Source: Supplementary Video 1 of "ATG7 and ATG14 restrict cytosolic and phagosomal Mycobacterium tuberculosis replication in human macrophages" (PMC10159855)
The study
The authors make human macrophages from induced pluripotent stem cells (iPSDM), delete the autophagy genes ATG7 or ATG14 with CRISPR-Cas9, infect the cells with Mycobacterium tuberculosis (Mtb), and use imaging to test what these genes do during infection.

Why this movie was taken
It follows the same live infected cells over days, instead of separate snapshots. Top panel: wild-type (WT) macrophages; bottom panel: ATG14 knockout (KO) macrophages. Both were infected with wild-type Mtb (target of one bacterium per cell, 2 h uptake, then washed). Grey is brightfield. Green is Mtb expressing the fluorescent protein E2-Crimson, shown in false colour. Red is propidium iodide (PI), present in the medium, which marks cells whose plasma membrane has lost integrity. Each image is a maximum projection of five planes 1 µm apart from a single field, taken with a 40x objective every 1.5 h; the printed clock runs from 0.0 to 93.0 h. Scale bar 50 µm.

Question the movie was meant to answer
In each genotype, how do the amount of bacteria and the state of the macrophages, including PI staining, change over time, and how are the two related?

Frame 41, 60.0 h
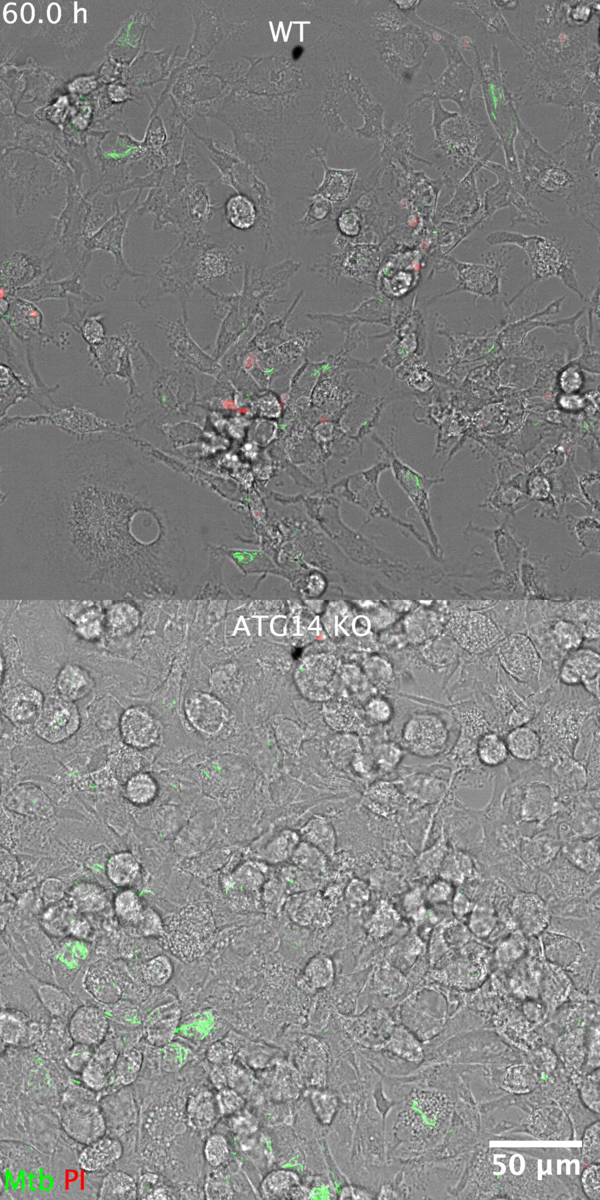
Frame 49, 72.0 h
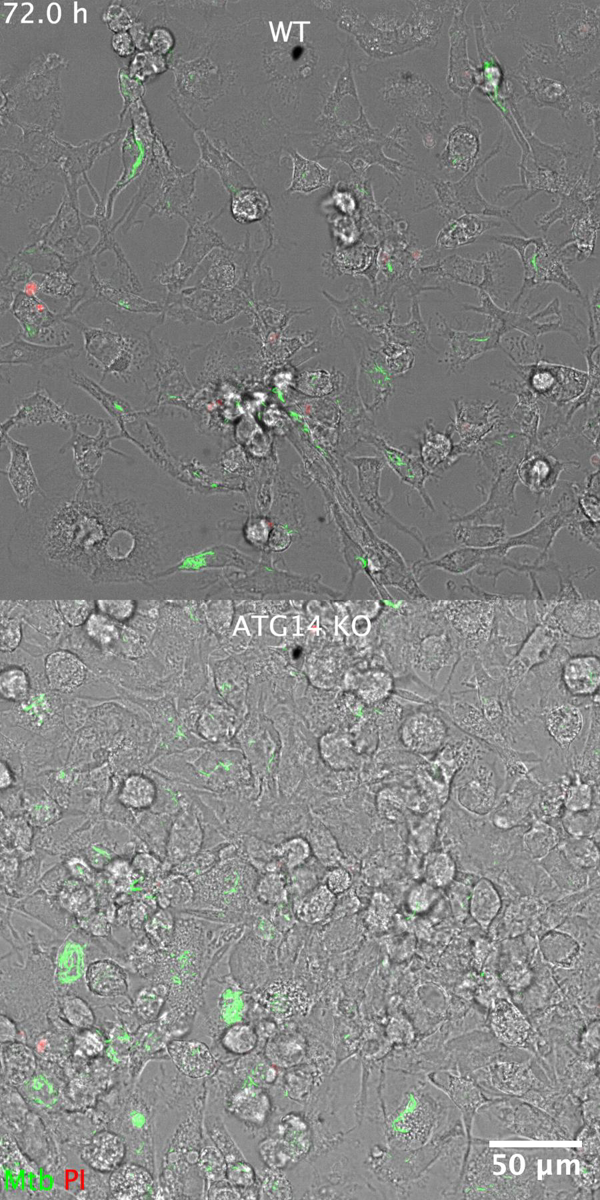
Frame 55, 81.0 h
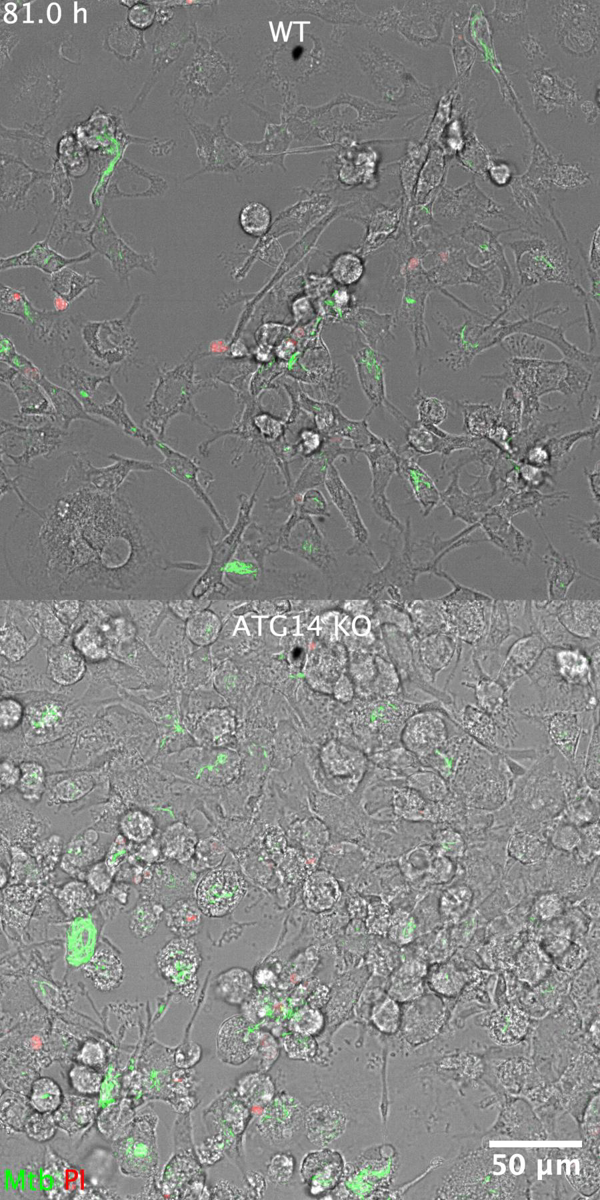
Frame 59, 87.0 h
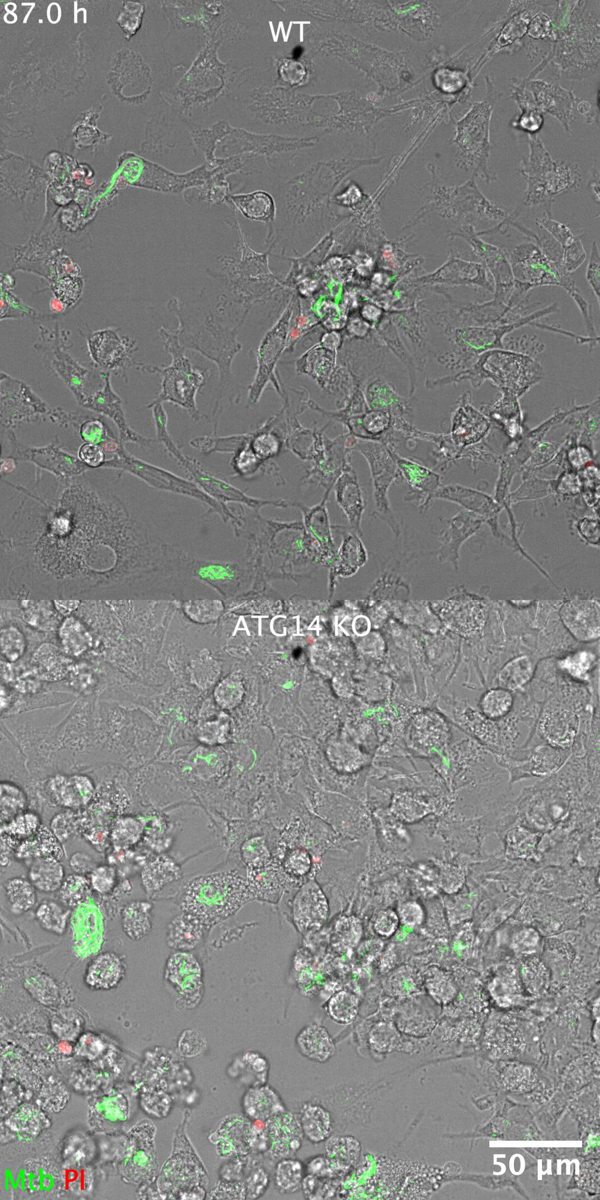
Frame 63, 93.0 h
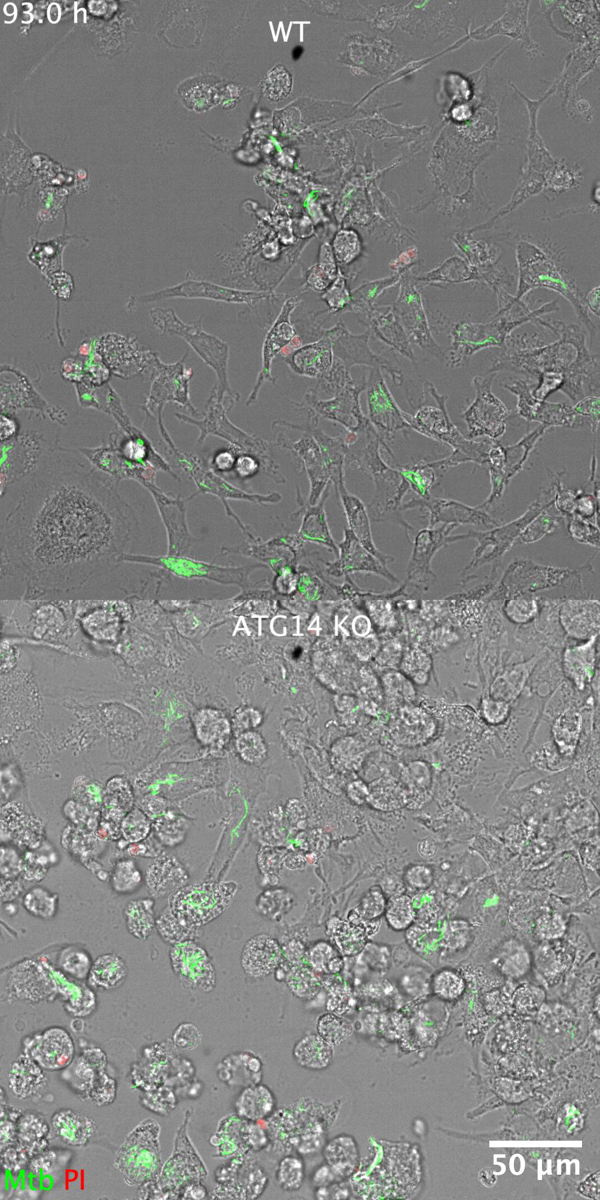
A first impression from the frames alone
KO layer retraction is regional and begins in the part of the field richest in Mtb. Seen: from about 76-79 h bare substrate opens in the left and lower parts, where aggregates and rod-filled cells are concentrated, while the upper right, with less Mtb, stays largely covered to 93 h. Cells at the gaps are rounded, granular and mostly PI-negative. Inference: load, signals from infected or dying cells, or released bacterial products may loosen adhesion locally before membrane failure. PI would then understate the damage. Crowding, tension or uneven seeding are alternatives.

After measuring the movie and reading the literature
Bare gaps open mainly where bacteria were dense
In the one filmed field of ATG14-lacking human macrophages infected with tuberculosis bacteria, the cell layer opened after about three days mostly where bacteria had been denser (7 of 8 high-load patches against 2 of 8 low-load patches), which most likely reflects ordinary load-linked cell death, although cause was not tested.

The tests that would settle this cannot be run here: there is no second knockout field, no uninfected live knockout, no density-matched wild type, and no adhesion or early-death marker.

A macrophage layer can open because cells die or because they let go. The first reader saw the ATG14-knockout layer open on the left and bottom and proposed that bacterial load loosens cells before their membranes fail.

The opening is real. Bare substrate was almost absent until 75 h and reached 10.5% by 93 h. In this one field it is regional, with the four quadrants in the same order for earlier bacterial load and final gap area. Of 16 tiles, 7 of 8 with higher load opened, against 2 of 8 with lower load. Because neighbouring tiles are not independent, this is a description, not a replicated result.

Several measurements go against the stronger version. Gaps do not begin in the richest area: the lower right, with a quarter of the lower-left load, leads, though some of its earliest signal is thin lamella. Early gaps follow height in the field as well as load, and are not especially close to bacteria. One nearly bacteria-free tile opened to 17%. Wild-type cells also opened late, with 5 of 8 high-load and 5 of 8 low-load tiles.

Cells look PI-negative partly because PI is faint over brightfield. Colour separation reveals more spots, and Fig. 4d shows the same field with many. Order is mixed: PI came first in 6 of 9 opening tiles; 3 opened without sustained PI. One infected cell contracted over 78-84 h without detectable PI to 91.5 h. So retraction before membrane failure is possible in places, but it is not the majority pattern and its cause is untested.

The best explanation is the paper's own: high load is followed by injury and death after 72 h, here visible as a broken layer. Uninfected knockout cells show little death at 96 h, but their adhesion was not measured. The nearest work I opened, PMC5319838, links load to death and times detachment against a membrane dye; PMC5350509 notes that dying infected cells detach after 72 h.

What is left as new is a spatial description, in one field, that the paper does not plot. The more than 20 fields recorded could test it.

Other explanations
1. Adhesion loss before membrane failure (first reader's idea), about 18% as main driver. For: 3 of 9 opening tiles opened without sustained PI; around one lower-right hole, spread cells thinned and withdrew with no PI at its edge until about 84 h; one Mtb-containing cell contracted over frames 53-57 without detectable PI to frame 62. Against: PI first in 6 of 9 tiles; PI is faint and may hide under green; PI-negative cells may already be dying. Untested: adhesion, annexin V, caspase. 
2. Crowding, tension, uneven seeding or position, about 17%. For: dense clumped layer from the first hours; early gaps follow height as well as load; one low-load tile opened to 17%; WT opens late without clear load relation. Against: early or prior texture, thin cover and aggregates predict late gaps poorly (rho between -0.30 and 0.15), and load keeps partial rho 0.77 given prior texture and thin cover. Untested: uninfected KO. 
3. Focus, contrast or segmentation artefact, about 3%. For: some early low-texture pixels are thin lamella. Against: late gaps are sharp-edged and UR is unchanged in the same frames.

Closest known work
Nearest: PMC5319838 (opened). Same: time-lapse of human macrophages with Mtb over about 80 h, death depends on load, detachment is used as a death sign and its time is correlated with DRAQ7 uptake, and death passes to cells that ingest dead infected cells. Differs: single wild-type cells; no map of layer opening; no ATG14. 
PMC10159855 (opened; source): same field, load-linked death; no gap map. 
PMC5350509 (opened): dying Mtb-infected cells detach beyond 72 h; no spatial analysis. 
PMC3102687 (opened): high but not low burden causes necrosis; population assays. 
PMC8564185 (opened): Mtb lowers focal adhesion kinase; its inhibition increases necrosis; impedance as adhesion/viability readout; no spatial or ATG14 test. 
PMC7210277 (opened): membrane damage, pyroptosis, local spread. 
Left as new: only the spatial description of layer opening against prior load, in one KO field.

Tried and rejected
Focus or contrast artefact for late gaps: rejected; for the earliest lower-right pixels, thin lamella partly explains them. 
Texture, thin cover or aggregates as better predictors of late gaps: rejected. 
Load as sole predictor of where gaps begin: not supported. 
'PI-negative' at face value: rejected as partly display. 
My first draft said PI generally precedes gaps; a tile count narrowed this to 6 of 9. It also misread lower-quadrant frame values and the PI range, now corrected from a check. 
My first PI mask missed faint spots and was replaced. 
Eight literature searches found no report of regional layer opening mapped to Mtb load; not proof of absence.

